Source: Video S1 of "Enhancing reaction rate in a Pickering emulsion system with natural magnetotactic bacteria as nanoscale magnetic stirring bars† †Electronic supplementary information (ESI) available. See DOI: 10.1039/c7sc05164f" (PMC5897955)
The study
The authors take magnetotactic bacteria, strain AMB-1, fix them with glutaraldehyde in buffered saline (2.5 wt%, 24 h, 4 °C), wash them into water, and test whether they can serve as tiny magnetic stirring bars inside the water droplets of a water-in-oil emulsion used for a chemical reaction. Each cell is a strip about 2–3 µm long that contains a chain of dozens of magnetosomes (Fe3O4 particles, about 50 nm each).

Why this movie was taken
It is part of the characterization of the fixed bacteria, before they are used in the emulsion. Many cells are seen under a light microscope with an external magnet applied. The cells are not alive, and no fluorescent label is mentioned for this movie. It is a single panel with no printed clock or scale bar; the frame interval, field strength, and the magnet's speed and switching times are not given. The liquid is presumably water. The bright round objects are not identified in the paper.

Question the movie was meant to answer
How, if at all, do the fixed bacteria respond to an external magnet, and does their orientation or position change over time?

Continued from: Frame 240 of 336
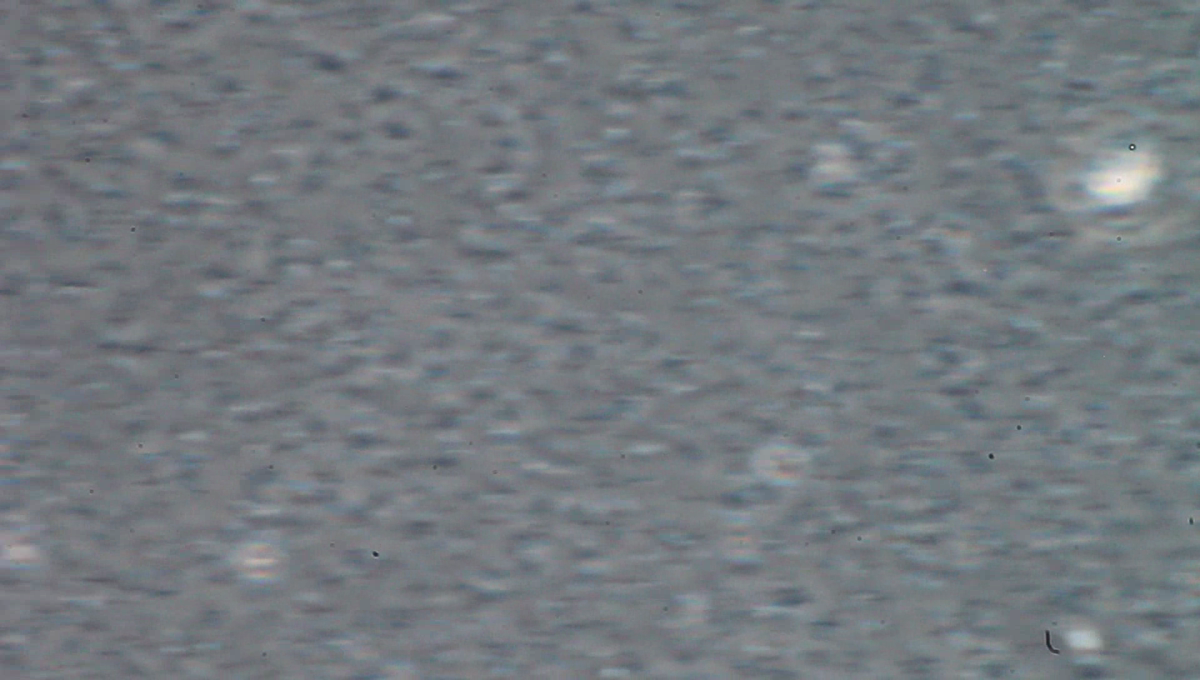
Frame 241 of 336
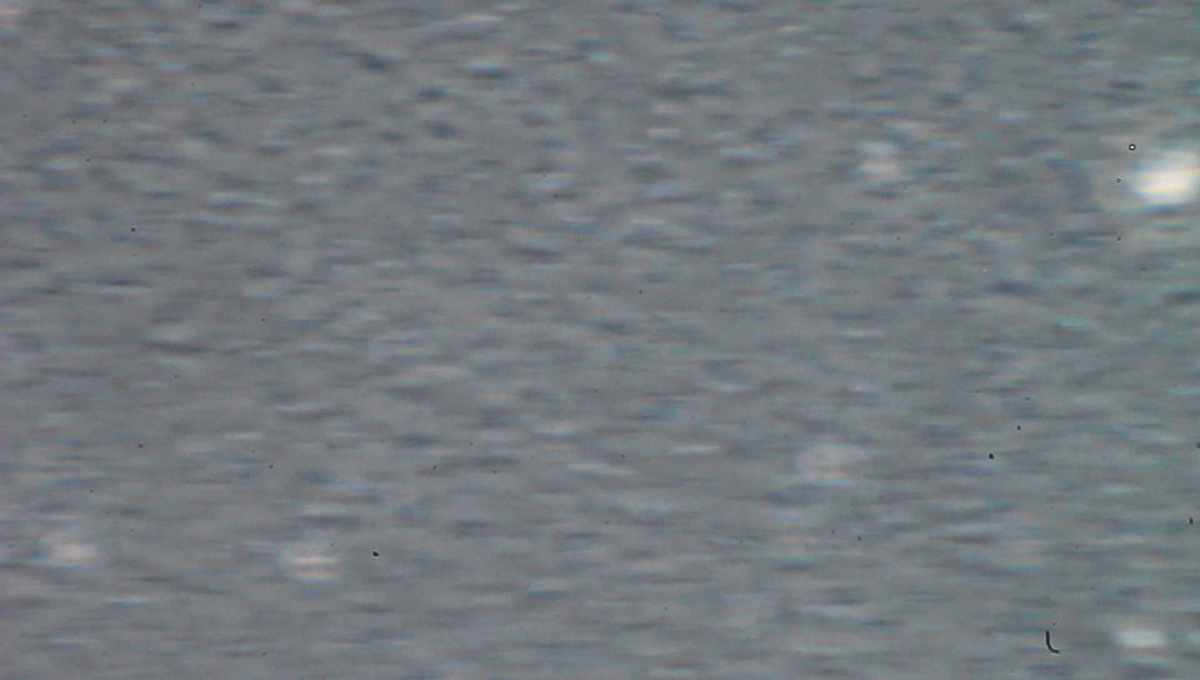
The dead cells are still being carried with the specimen, with no magnetic turning that can be separated from the ride. At their recent pace, a full turn in some twenty frames, they would turn about 10–20° in this one frame, which this smear could hide.

Cells, round bodies and the bright mass again move the same way past the fixed hook and specks. The bright mass, now meeting the edge of view, advances slightly less than the round bodies lower down. This repeats the earlier position-dependent difference, so it still fits a small pivot or uneven motion during camera readout better than a magnetic pull. Smear is also heavier low in the field, while some cells higher up still show tilted outlines, so the flatter look below is not evidence of better alignment.

A steep, curved outline beside the bright mass keeps its shape and spacing, consistent with cells and water moving together at low Reynolds number, where inertia is negligible.

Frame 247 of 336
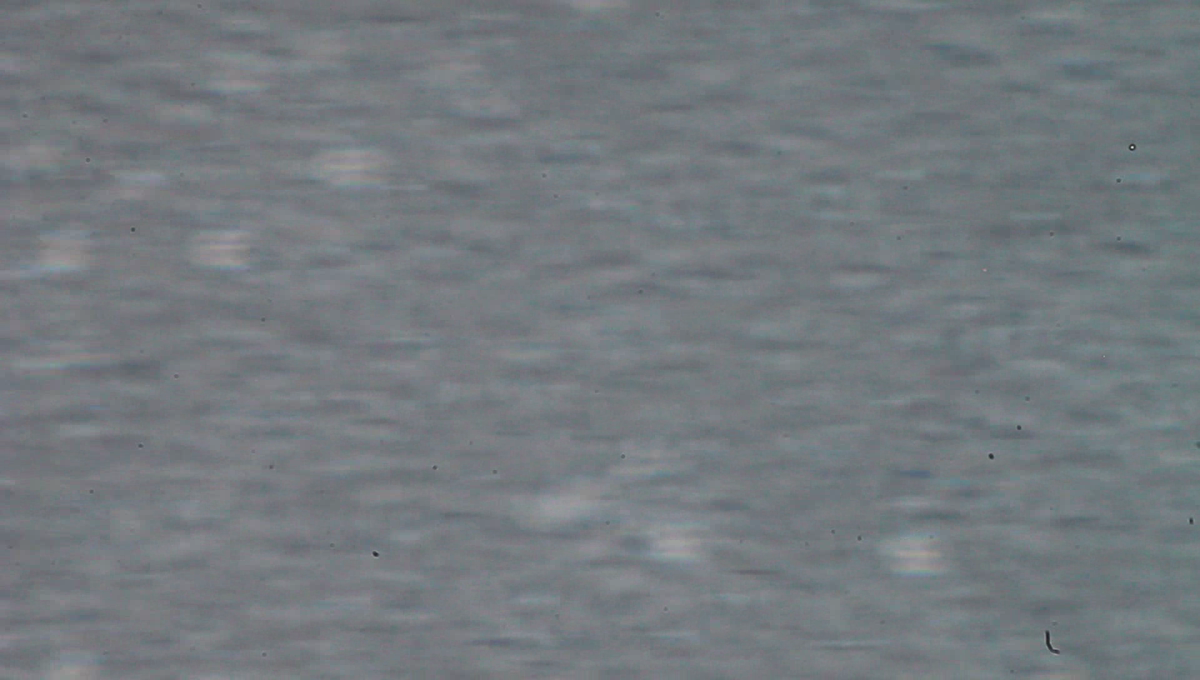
The dead cells are still riding with the moving slide, which speeds up and then slows in the last frame. About half the field has been replaced, so many cells here are not those followed earlier. The newcomers look about as densely spread, which suggests no steep build-up of cells along this stretch, although smear prevents counting.

I earlier allowed a slight pivot of the slide; uneven motion during camera readout now fits better. While the slide accelerates, low-lying round bodies tend to advance slightly farther, but as it slows they fall behind those higher up. A magnetic pull would not reverse this way, least of all across unidentified bodies that have shown no response.

At their earlier pace the cells could have turned by tens of degrees, but smear hides their axes at peak speed. As it eases, some shorter, tilted outlines reappear, too few to show whether they share a direction. The magnetic response is therefore unreadable here, not shown to have stopped.

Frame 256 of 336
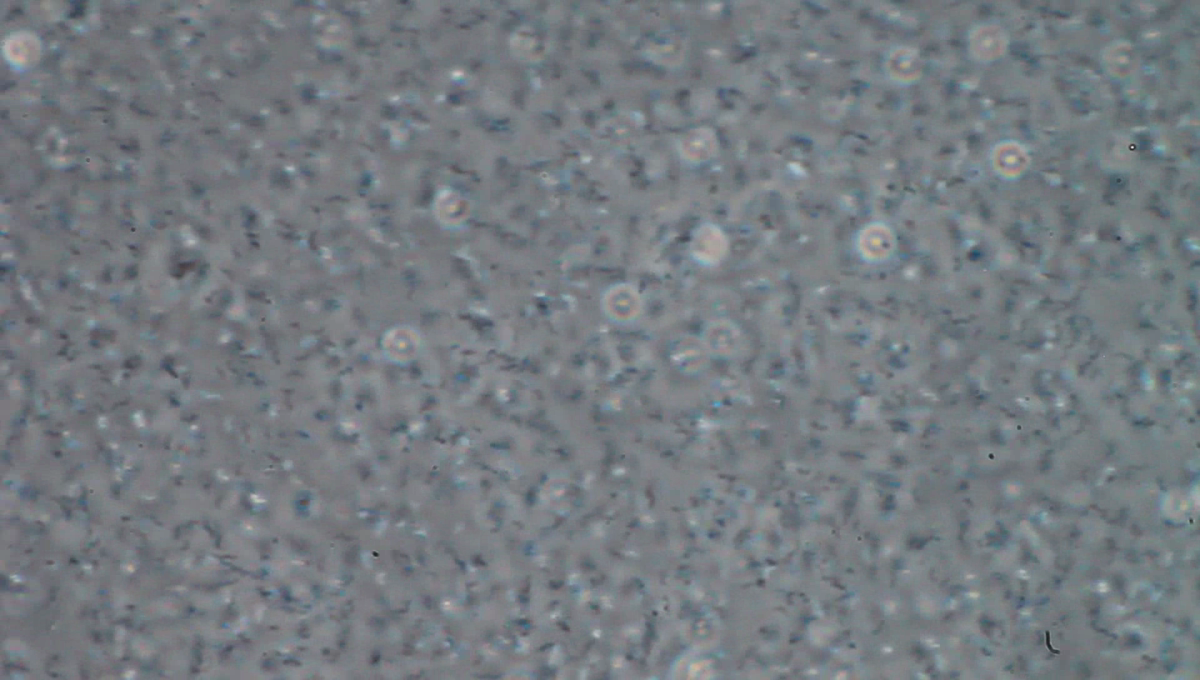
The dead cells are almost at rest again, and at this moment they share only a weak common axis. The slide first speeds up once more, then brakes steadily. As the smear fades, the flat streaks give way to short cells and compact dark spots pointing many ways, so much of the earlier flat look was indeed blur.

Short, scattered outlines resemble the steep stages seen before the move. Probably the field is weak here or tipped out of the focal plane, which would leave many cells partly end-on. Different depths and residual blur could also shorten them, so this need not mean the cells have lost their moments. Whether they still turn requires the next stretch.

Round bodies keep their spacing as they slow, and the cells show no obvious onward streaming past them, as expected in a viscous layer. This new area holds cells throughout, with some local patchiness but no clear one-sided build-up toward a magnet.

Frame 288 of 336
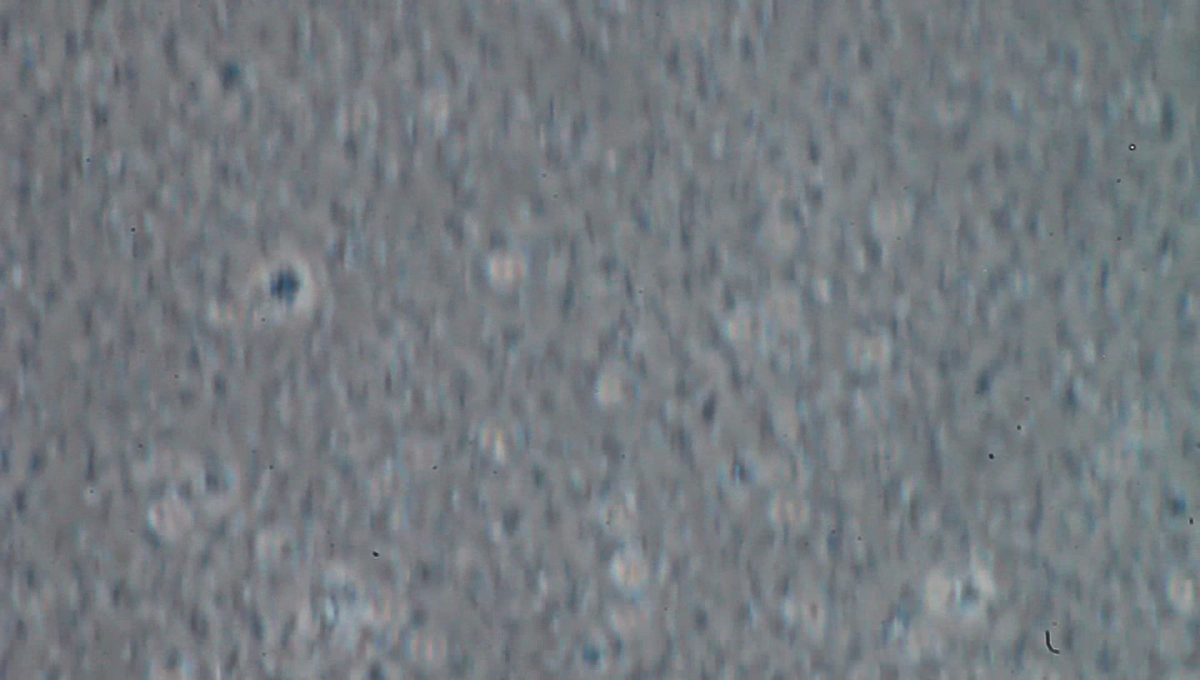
The dead cells show that they still turn in this new area, which answers the question left open by the slide movement. Once the slide stops, they swing clockwise through a loose slight tilt, a tightly aligned flat pose and a lean to nearly steep in about ten frames. They reach the tight flat pose almost exactly when 20-frame turns counted on from before the ride would bring them there. The field therefore probably kept turning throughout the ride, with the cells following. By the same count, the weak order just before belonged to the loosest stage of the turn, with residual blur added. Cells also still slip slowly past the stationary round bodies, the same way as before.

The slide then moves again, at right angles to its first travel, in more than one push: it speeds up, slows and speeds up again. Streaks now run along this new direction and even the round bodies are smeared, while the hook stays fixed, so the upright look is not evidence of alignment. A dark-centred body, perhaps an out-of-focus clump, rides along with the rest. Cells remain spread throughout, with no clear gathering toward a magnet.

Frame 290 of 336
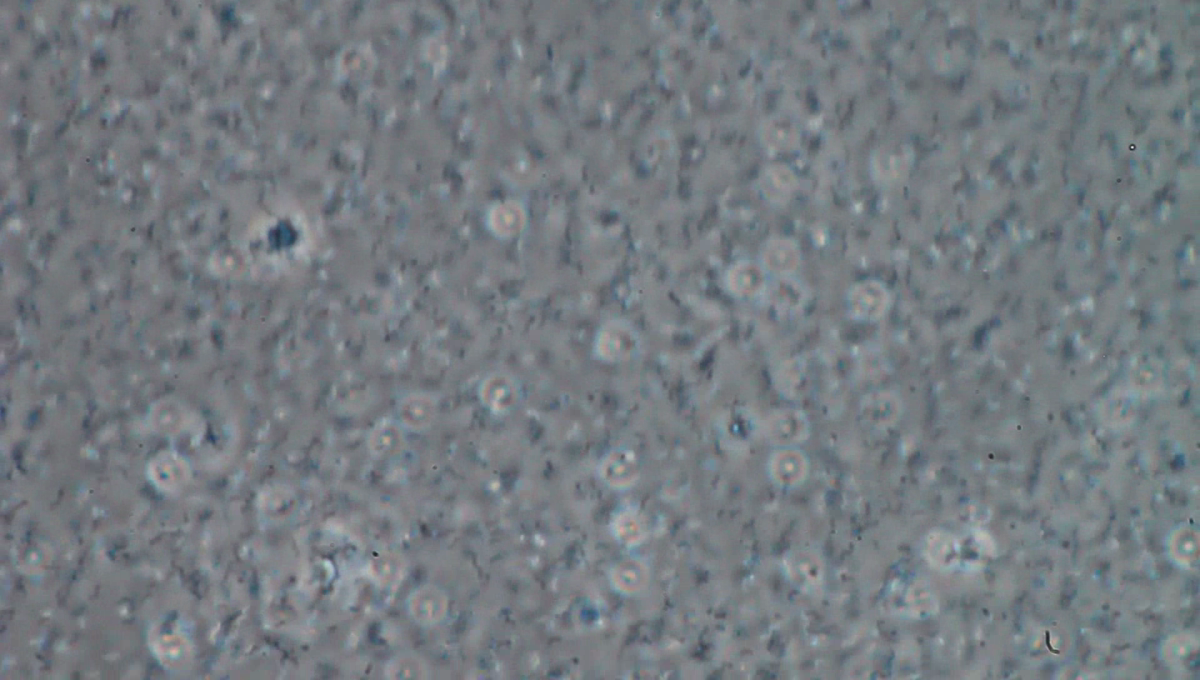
The dead cells are coming back to rest with the slide, and they show no turning that can be separated from its braking. As the smear lifts, the upright streaks break up into short, mixed outlines with at most a weak steep bias. Much of the earlier uprightness was therefore blur. Twenty-frame turns counted on from before would bring the cells here from steep to oblique, in the looser half of the turn, so mixed outlines are expected, but residual blur makes this one pose weak evidence.

Cells, round bodies and the dark-centred body travel together and slow together. Bodies low in the field lag those higher up, again as expected from camera readout during braking, not magnetic pull. The dark core now looks lumpy and irregular, which supports a dense clump of cells or debris. Many round bodies resolve into rings of similar size with a central spot, so they are probably compact, out-of-focus particles at a shared depth, perhaps on one glass surface, which would explain their stillness.

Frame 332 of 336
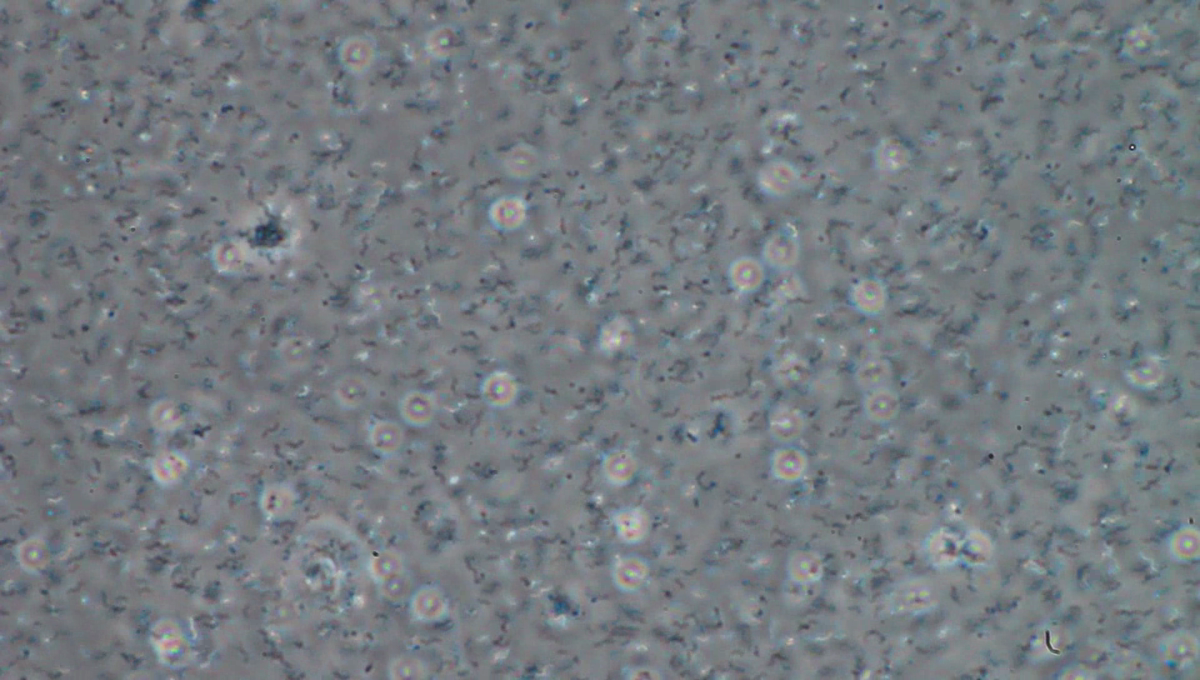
The dead cells keep turning once the slide is at rest, and they do so at more than one depth. They make about two further full turns, clockwise and 20 frames each, with tight flat passes about when the count from the first area predicts. So neither slide movement has broken the rhythm, and the cells now lie nearly flat, in the looser half of a turn.

Meanwhile the focus is being moved through the liquid. The round bodies fade together and return as brighter, tighter rings, which supports my guess that most share a depth. Another body, low in the field, sharpens when they fade and spreads into a broad ring when they return, so it probably lies at a different level. The cells in focus share an axis and the same timing at successive levels, as expected if the field acts throughout this thin layer.

The cells again slip past the round bodies by about a cell length per turn. The dark clump, now with a jagged, cell-like fringe, creeps the same way at less than half their speed, while a round body beside it stays still. Its core shows no clear turning, so it is not firmly stuck, but perhaps drags along the glass or is too large to follow.

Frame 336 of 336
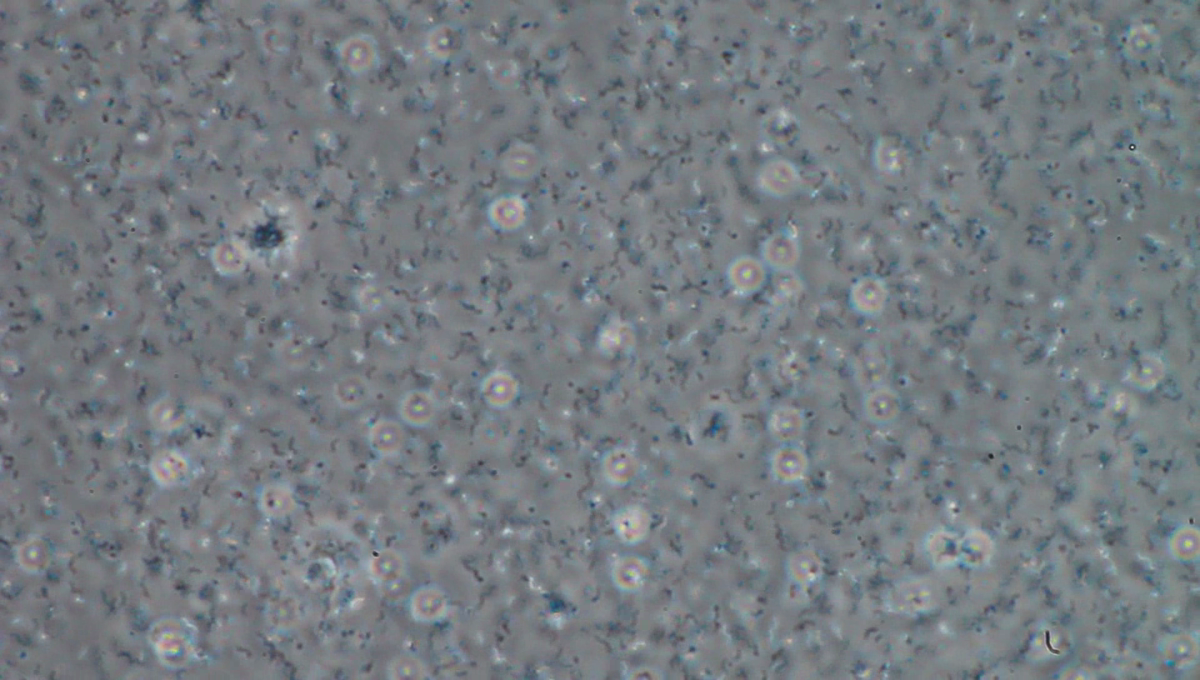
The dead cells are still turning as the movie ends, so fixation has left a lasting magnetic handle on each body. In these last four frames they swing clockwise through almost a quarter turn, slowly at first from their nearly flat pose, then faster through the opposite lean, and finish steeper, more mixed and wavy. This is the loosest stage of the 20-frame turn, arriving on time.

The round bodies keep their rings and places throughout, so neither refocusing nor slide movement explains the loosening. That supports a real loss of shared order at this stage, probably because the field weakens or tips out of the focal plane there, or because cells with different moments and drag lag by different amounts. The large dark clump shows no clear rotation; its moments may cancel, or its drag may be too great.

Cells remain spread throughout the field, and their slow shared slip is too small to judge over so few frames. The movie thus supports repeated turning of individual cells, but does not show whether that turning stirs the liquid, and it includes no identified magnet-off period for comparison.

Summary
Each dead AMB-1 cell behaves as a compass needle. Glutaraldehyde stopped its motility, but its magnetosome chain probably kept a permanent dipole coupled to the crosslinked body, so an external field can turn the cell passively against viscous drag. At frame 1 most cells already share an axis. Through about frame 231 that axis goes round clockwise, one full turn every 20 frames and never reversing: about eleven and a half turns. Within each turn, order is tightest at one flat pass, about half as strong at the next, and weakest at the steep stage after that. Cells also slip slowly together past the stationary round bodies, by roughly a cell length per turn. Around frames 232–258 the whole specimen slides past fixed optical marks. This was slide movement, and smear hid the cells' axes. Turning is visible again at about 259–268, is obscured by a second slide movement until about 291, then continues to frame 336, including while the focus changes. It resumes each time almost in step with the earlier count, so it probably never stopped. The frame interval is unknown, so no rate in seconds can be given.

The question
The movie answers most of this. Orientation clearly changes over time: the fixed cells reorient together, repeatedly and in one sense, with a steady period, while round bodies among them hold their places. Magnetic torque is the best explanation, because Brownian motion would scatter the axes and steady flow would not keep turning them in this rhythm. Frame-by-frame changes of about 7–40° leave no room for the population to be rocking instead. Position also changes, in two ways. The large displacements (about frames 232–258 and 266–291) are slide movement. The slow slip, amounting to roughly ten cell lengths by frame 231, is uniform across the field, keeps the same general direction at every stage of the turn, and changes its speed and heading gradually. Slow flow past bodies stuck to the glass fits best, but a steady gradient pull cannot be excluded. No build-up at one side is seen. The magnet is never seen, no field-off period is identified, and whether the cells stir the liquid is not shown.

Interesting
1. Alignment loosens once per full turn, not once per half turn (for example near frames 16, 56 and 336). Rods look the same after half a turn, so the field probably differs between its two halves, by strength, tilt or an added constant field, or some cells slip and rock about a fixed direction. Cell outlines hardly shorten, which argues against most cells tipping end-on. I am sure of the loosening, unsure of the cause. Measuring the field at the sample, and tracking single cells under a uniform rotating field of increasing frequency until each slips, would separate these.

2. Not every body follows. A long helical cell or string rocked once per turn without going round (frames 43–97) while drifting with the rest, as expected if drag grows faster with length than moment does. Groups that look like upright strings, as near frames 169–211, can instead be neighbours turning in place. Confidence is moderate for lagging, low for true dipolar joining. Comparing live, fixed and demagnetized cells, with and without field, would test it. Strings should slip at lower frequencies, which matters for stirring.

3. The large dark clump (frames 290–336) shows no clear rotation but creeps the same way as the cells at less than half their speed, so it is not firmly stuck. It may have cancelling moments or drag along the glass. Confidence is low. Free, non-magnetic beads in the same liquid would show whether the shared drift is flow; stopping the magnet would show whether it depends on turning.

